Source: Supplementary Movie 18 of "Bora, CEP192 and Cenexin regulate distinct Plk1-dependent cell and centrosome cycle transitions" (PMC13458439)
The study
The authors deplete the kinase Plk1, or proteins thought to activate it (Bora, Cep192, Cenexin, Aurora A), in human hTERT-RPE1 cells and test what each contributes to the cell cycle and the centrosome cycle.

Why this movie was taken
It belongs to a live-imaging series that times S phase and G2 after different siRNA treatments. Here the cells were treated with siRNA against Plk1 and the movie is labelled as S phase; a separate movie shows control siRNA. The cells carry endogenously tagged mRuby-PCNA, a replication protein whose nuclear pattern is used to tell cell-cycle phases apart: spots mark active replication forks, while a diffuse signal is seen outside S phase. The methods also list SiR-tubulin (microtubules) and SPY505-DNA (DNA) for these recordings. The paper does not say which display colour is which marker. Single panel; one image every 10 min; printed clock (hours:minutes) from 00:00 to 13:20. Scale bar 5 µm.

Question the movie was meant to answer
How does the nuclear PCNA pattern change over time in a cell treated with Plk1 siRNA, and how long does S phase last?

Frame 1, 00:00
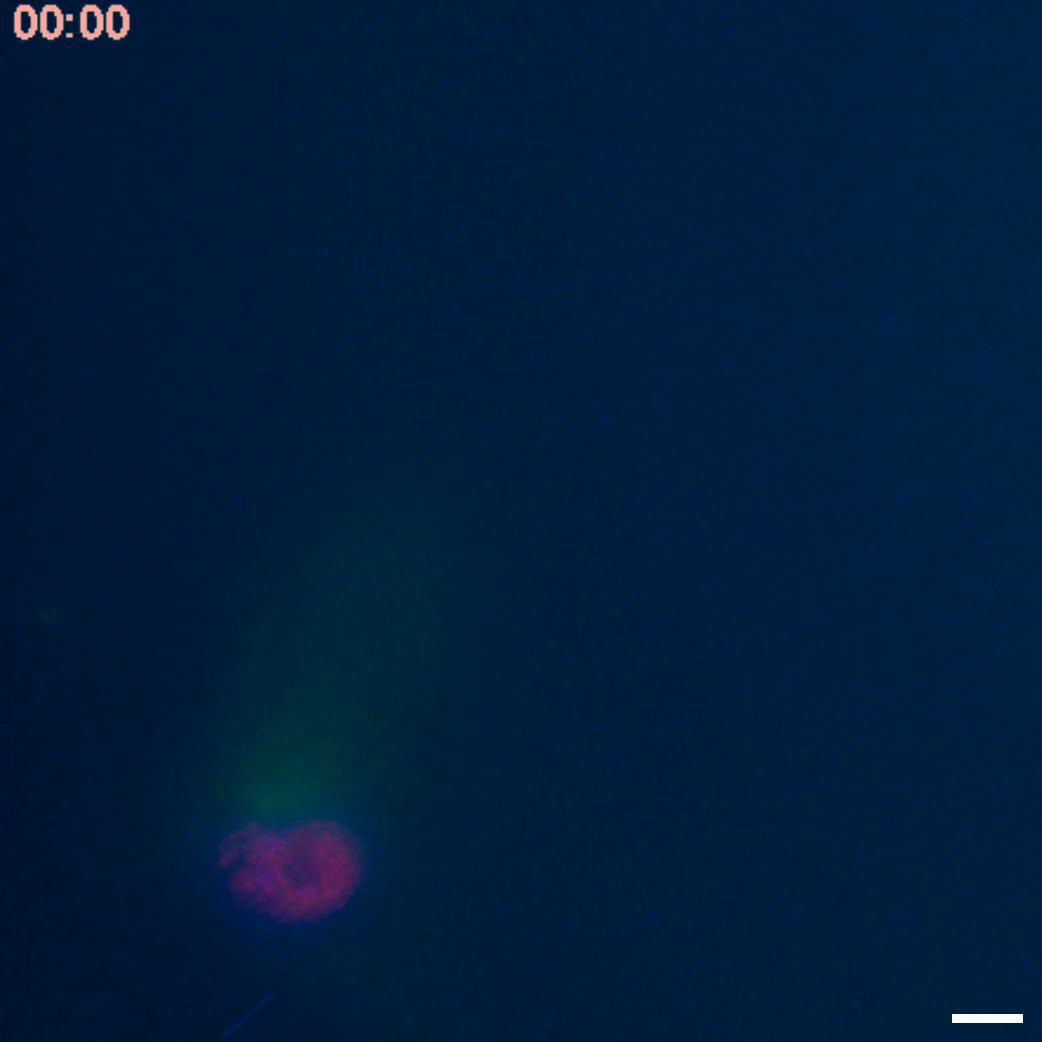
This is a single human RPE1 cell, filmed to follow DNA replication through PCNA, the ring-shaped clamp that tethers polymerases to DNA. In other cells, PCNA is diffuse in the nucleus during G1, gathers into many fine foci when forks fire in early S, moves to perinuclear and perinucleolar sites and then to fewer, larger foci in late S, and becomes diffuse again in G2. The interval with foci therefore times S phase. Plk1 is best known for centrosome maturation and mitotic entry, so the experiment asks whether its depletion also alters replication or mainly affects what follows.

At the start, the grainy nuclear signal is probably mRuby-PCNA, overlapping a weaker signal that may be DNA. The grain is not resolved into foci: it could be many small early-S sites, or unbound PCNA spread unevenly through a compact G1 nucleus, so late G1 and early S are equally open. A dimmer round region inside is probably a nucleolus. Near the indentation, the probable DNA signal has two brighter spots with little extra PCNA, perhaps dense heterochromatin. The nucleus is compact, about 10 µm across. Facing its notch, a cytoplasmic signal, presumably SiR-tubulin, is densest and fades along an elongated cell body, as expected if microtubules radiate from a centrosome beside the nucleus. No single frame can show how well Plk1 was depleted.

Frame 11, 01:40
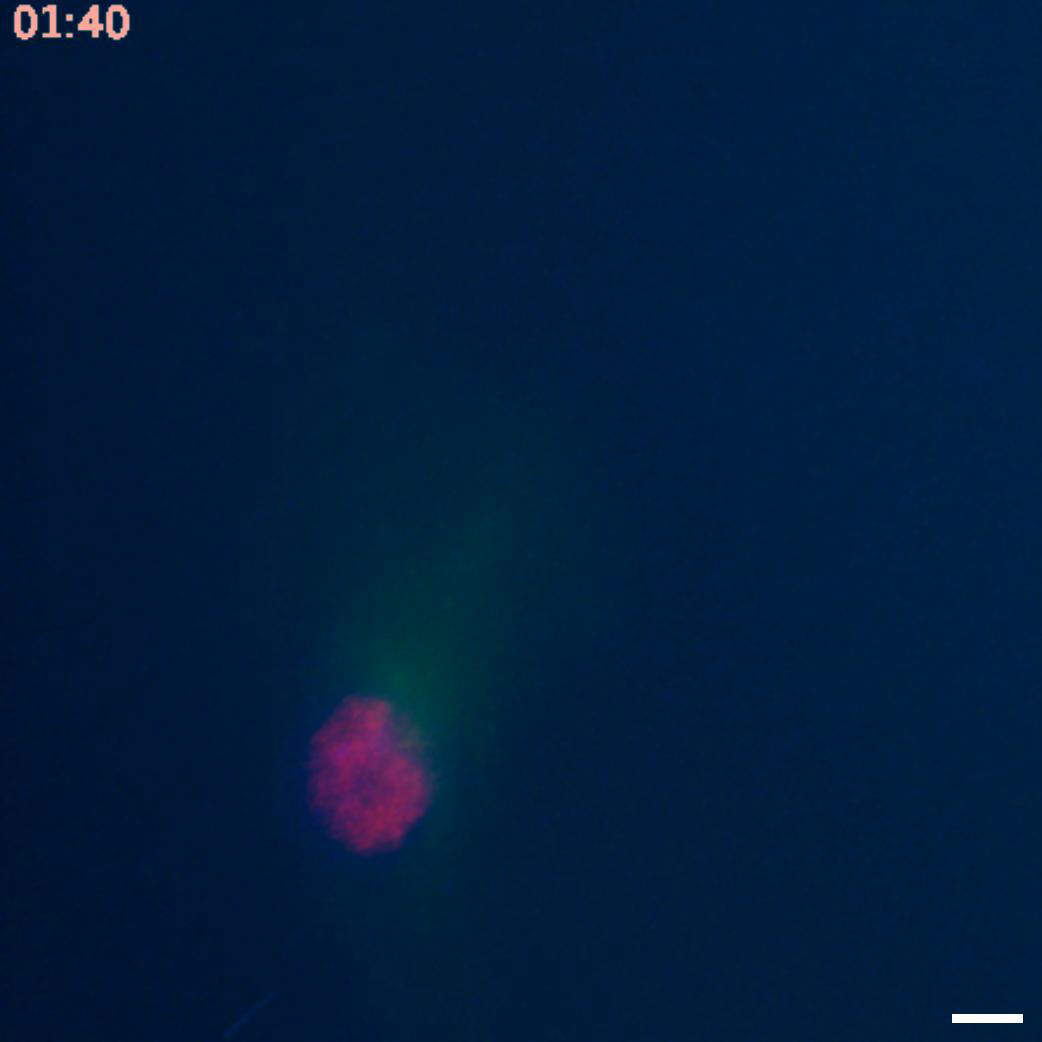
The cell begins to raise its nuclear mRuby-PCNA level, by roughly a third between about 01:00 and 01:40, while its grain becomes less marked relative to the mean. More PCNA without sharper grain fits clamp protein accumulating around the G1/S transition better than more sites being loaded. In this type of RPE1 reporter cell, mRuby-PCNA stays low for 8 to 10 h after mitosis and then rises, which has been used to mark S-phase entry [PMC5464964]. No replication foci are resolved, so late G1 and earliest S both remain possible. The two DNA-bright spots persist near the notch, still with little extra PCNA.

The nucleus grows from about 10 by 7 to 11 by 8.5 µm in outline, and its notch becomes shallow. Nuclear import and chromatin decompaction could drive this, as could flattening of the cell; a 2D view cannot separate volume growth from spreading.

The nucleus also travels roughly 9 µm toward the tubulin-rich side while turning its long axis, most clearly between 00:50 and 01:10. The densest tubulin signal stays beside it throughout, so the probable centrosome and nucleus move together. This fits a migrating cell whose nucleus is carried by microtubule motors and actomyosin, though the cell edge is too faint to confirm migration.

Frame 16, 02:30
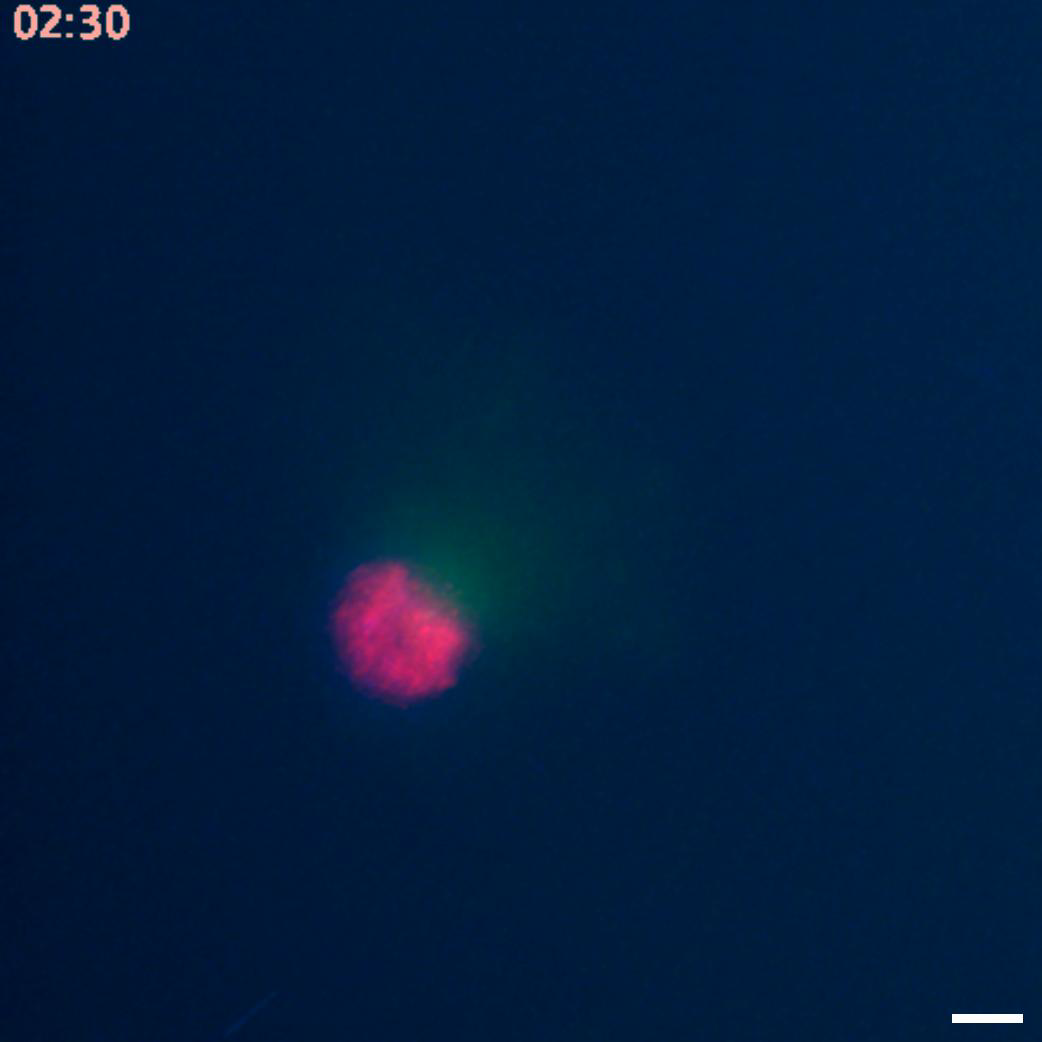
The cell accumulates nuclear PCNA quickly, by about two thirds between 01:40 and 02:30 and mostly after 02:00, while the pattern becomes smoother rather than more punctate. E2F-driven PCNA expression around S-phase entry would explain this; in the same kind of reporter cell, rising mRuby-PCNA marks S-phase onset, although there the rise is gradual [PMC5464964]. Part of the change is probably optical, because the probable DNA signal also brightens by about a fifth as the nucleus rounds and so may thicken or come into better focus. PCNA rises more than DNA, so real accumulation is likely as well. A small dim area is probably nucleolar. Without resolved foci, the cell is best placed near the G1/S boundary, and brighter signal alone does not show more active forks.

The nucleus rounds up, from about 11 by 8.5 to roughly 10 by 9 µm, with little change in projected area. It advances another 10 µm or so in uneven steps, still trailing the tubulin-rich region. The faint tubulin signal behind it fades and the elongated signal ahead becomes shorter and broader. This fits a migrating cell retracting its rear and relaxing tension that had stretched the nucleus, although the cell edge remains unseen.

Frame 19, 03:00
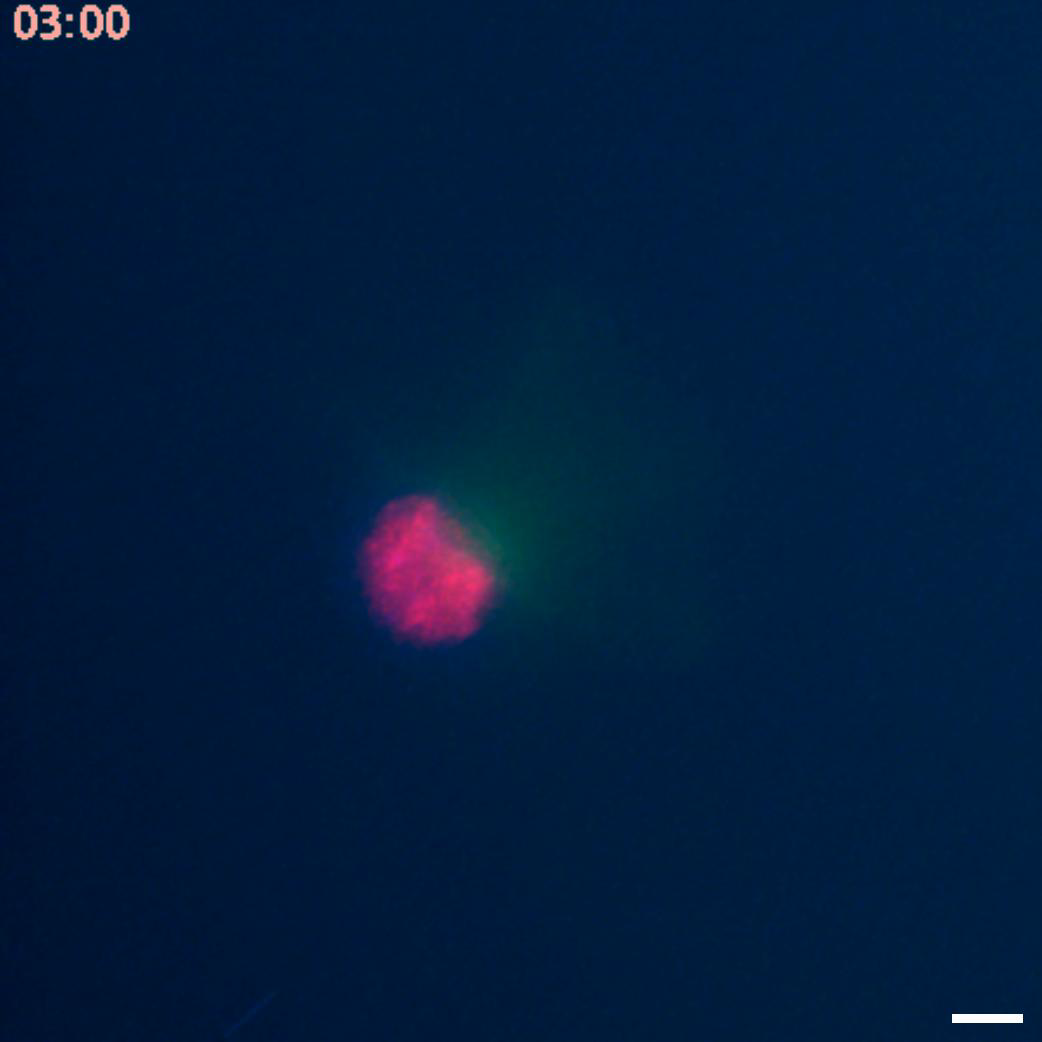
The cell holds its new PCNA level, and the nuclear pattern stays close to even: only faint texture is visible, with no resolved foci and no perinuclear or perinucleolar pattern. If replication has begun, its sites are too small and numerous to separate here, so the cell lies somewhere between late G1 and early S. In other human cells the early pattern persists for hours as successive groups of origins fire, so half an hour without a transition does not suggest that Plk1 siRNA has stalled replication. The brightening noted at 02:30 has levelled off but not reversed, so it was not a momentary focus change.

The nucleus moves another 5 µm or so, with steps shrinking from about 2 to 1 µm per 10 min. Its side facing the densest tubulin is flattened to slightly indented, so microtubules and motors around the probable centrosome may be pressing on the envelope there. Ahead of it, faint tubulin signal spreads into a broad fan, as if the microtubule array fills a wide leading lamella. Directed migration is therefore more plausible, although the cell edge is still unseen.

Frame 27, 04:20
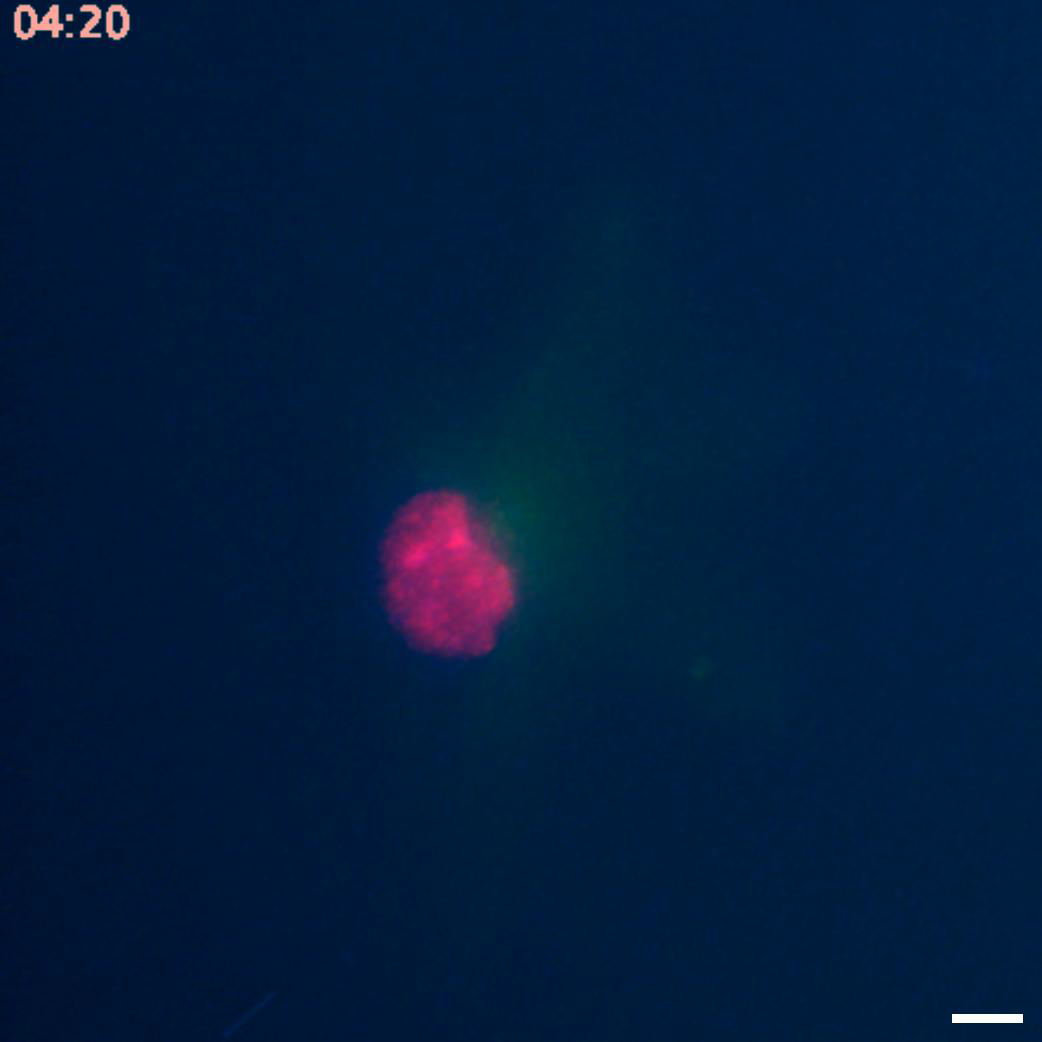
The cell is probably in S phase, as clamps begin to concentrate at particular places. From about 03:30 a few brighter mRuby-PCNA patches stand out, first near the tubulin-facing edge and by 04:10 to 04:20 more toward the nuclear interior. The two most persistent lie on the DNA-bright spots beside the notch. Those spots carried little extra PCNA before 03:20 but are about 1.4 times brighter than the rest of the nucleus by 04:20, without a matching increase in DNA signal. A fold or thicker region alone would brighten both signals, so local clamp loading is more likely, although dense chromatin usually replicates late and the forks may lie in neighbouring DNA. The patches are too few and irregular to call a mid- or late-S transition.

The nucleus lengthens from about 10.5 to nearly 12 µm while its width holds near 9 µm, consistent with growth during replication or with flattening. It has almost stopped, advancing only 1 to 2 µm in 80 min. Meanwhile the tubulin signal beside it becomes more diffuse and faint arms reach farther out, so the cell is probably spreading rather than carrying its nucleus forward.

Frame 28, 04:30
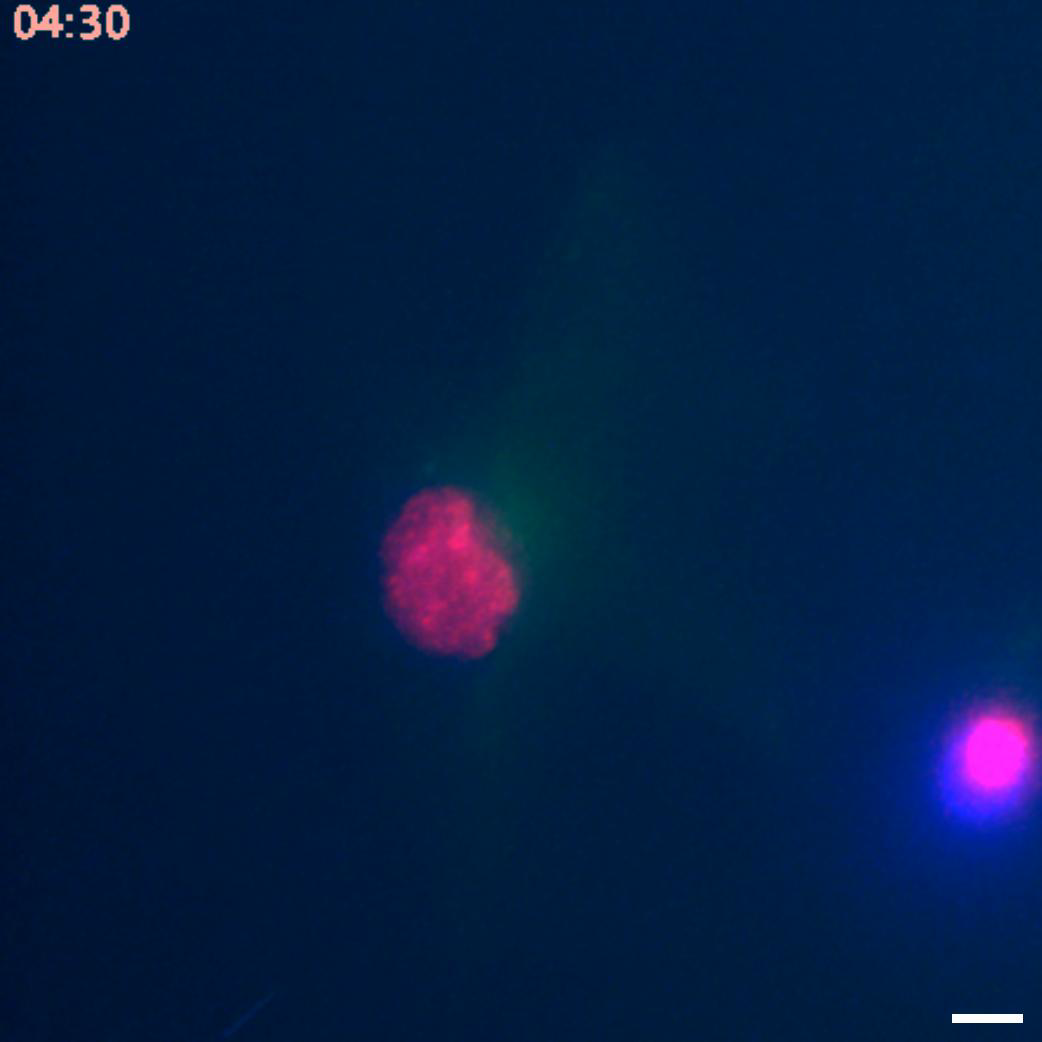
The tracked cell continues in its probable S phase with little change. Its nucleus stays near 12 by 9.5 µm and almost stationary, and mRuby-PCNA remains finely grained. The bright patch by the indented side persists, while the one deeper inside fades into the surrounding grain. Replication sites may be turning over, but a small change in focus or nuclear tilt would do the same, so the uneven pattern at 04:20 is weaker evidence for clustered firing than it seemed. There is still no mid- or late-S pattern.

A compact, saturated body about 5 µm across appears some 40 µm away, on the tubulin-rich side, having been absent 10 min earlier. It is probably a drifting apoptotic fragment or fluorescent debris: it is smaller than a nucleus, has no evident microtubule array, and its signals are offset, as if it moved between exposures. If the second signal is DNA, condensed chromatin would fit, but autofluorescence is possible. The tracked nucleus shows no visible response, and one such body cannot be linked to Plk1 loss.

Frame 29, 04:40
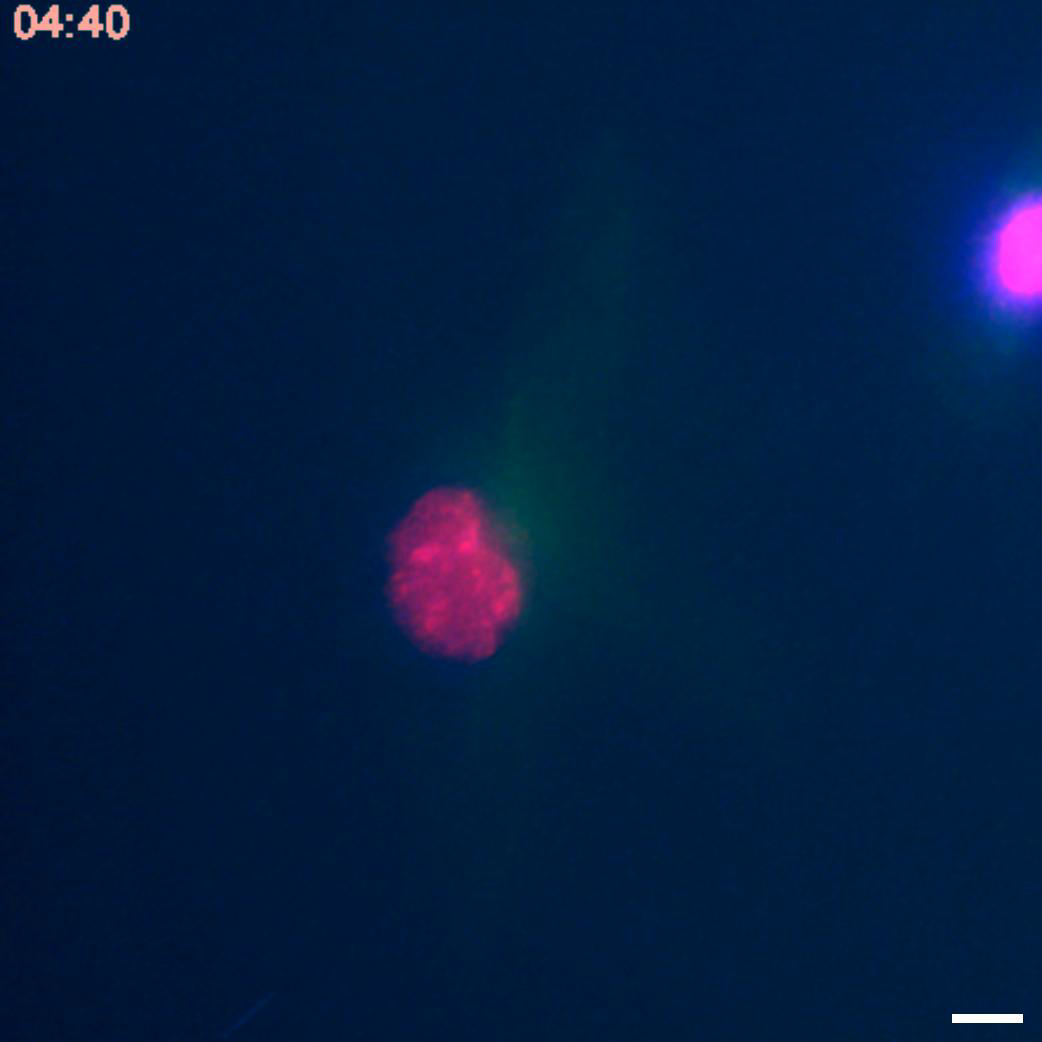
The cell's replication pattern becomes slightly patchier again. mRuby-PCNA forms several brighter clusters about 1 µm across: two on the DNA-bright spots, by the indentation and deeper inside, and a weaker one along the tubulin-facing margin. The first two have been recognizable since about 04:00, so this frame strengthens an existing pattern rather than marking its onset. The marginal cluster is away from those spots, so dense chromatin does not account for all of them. Clustered replication sites remain likely, which favours S phase over late G1. Sharper focus could still add contrast, and one frame is not a mid-S transition. The nucleus keeps its size and indentation and moves less than 0.5 µm, with the densest tubulin still alongside.

The saturated body has left its earlier place, and a similar one sits about 35 µm from that place, partly outside the field. If it is the same object, that shift in 10 min is much faster than RPE1 cells usually crawl, which supports unattached, drifting debris or a dead-cell fragment. The tracked cell again shows no evident response.

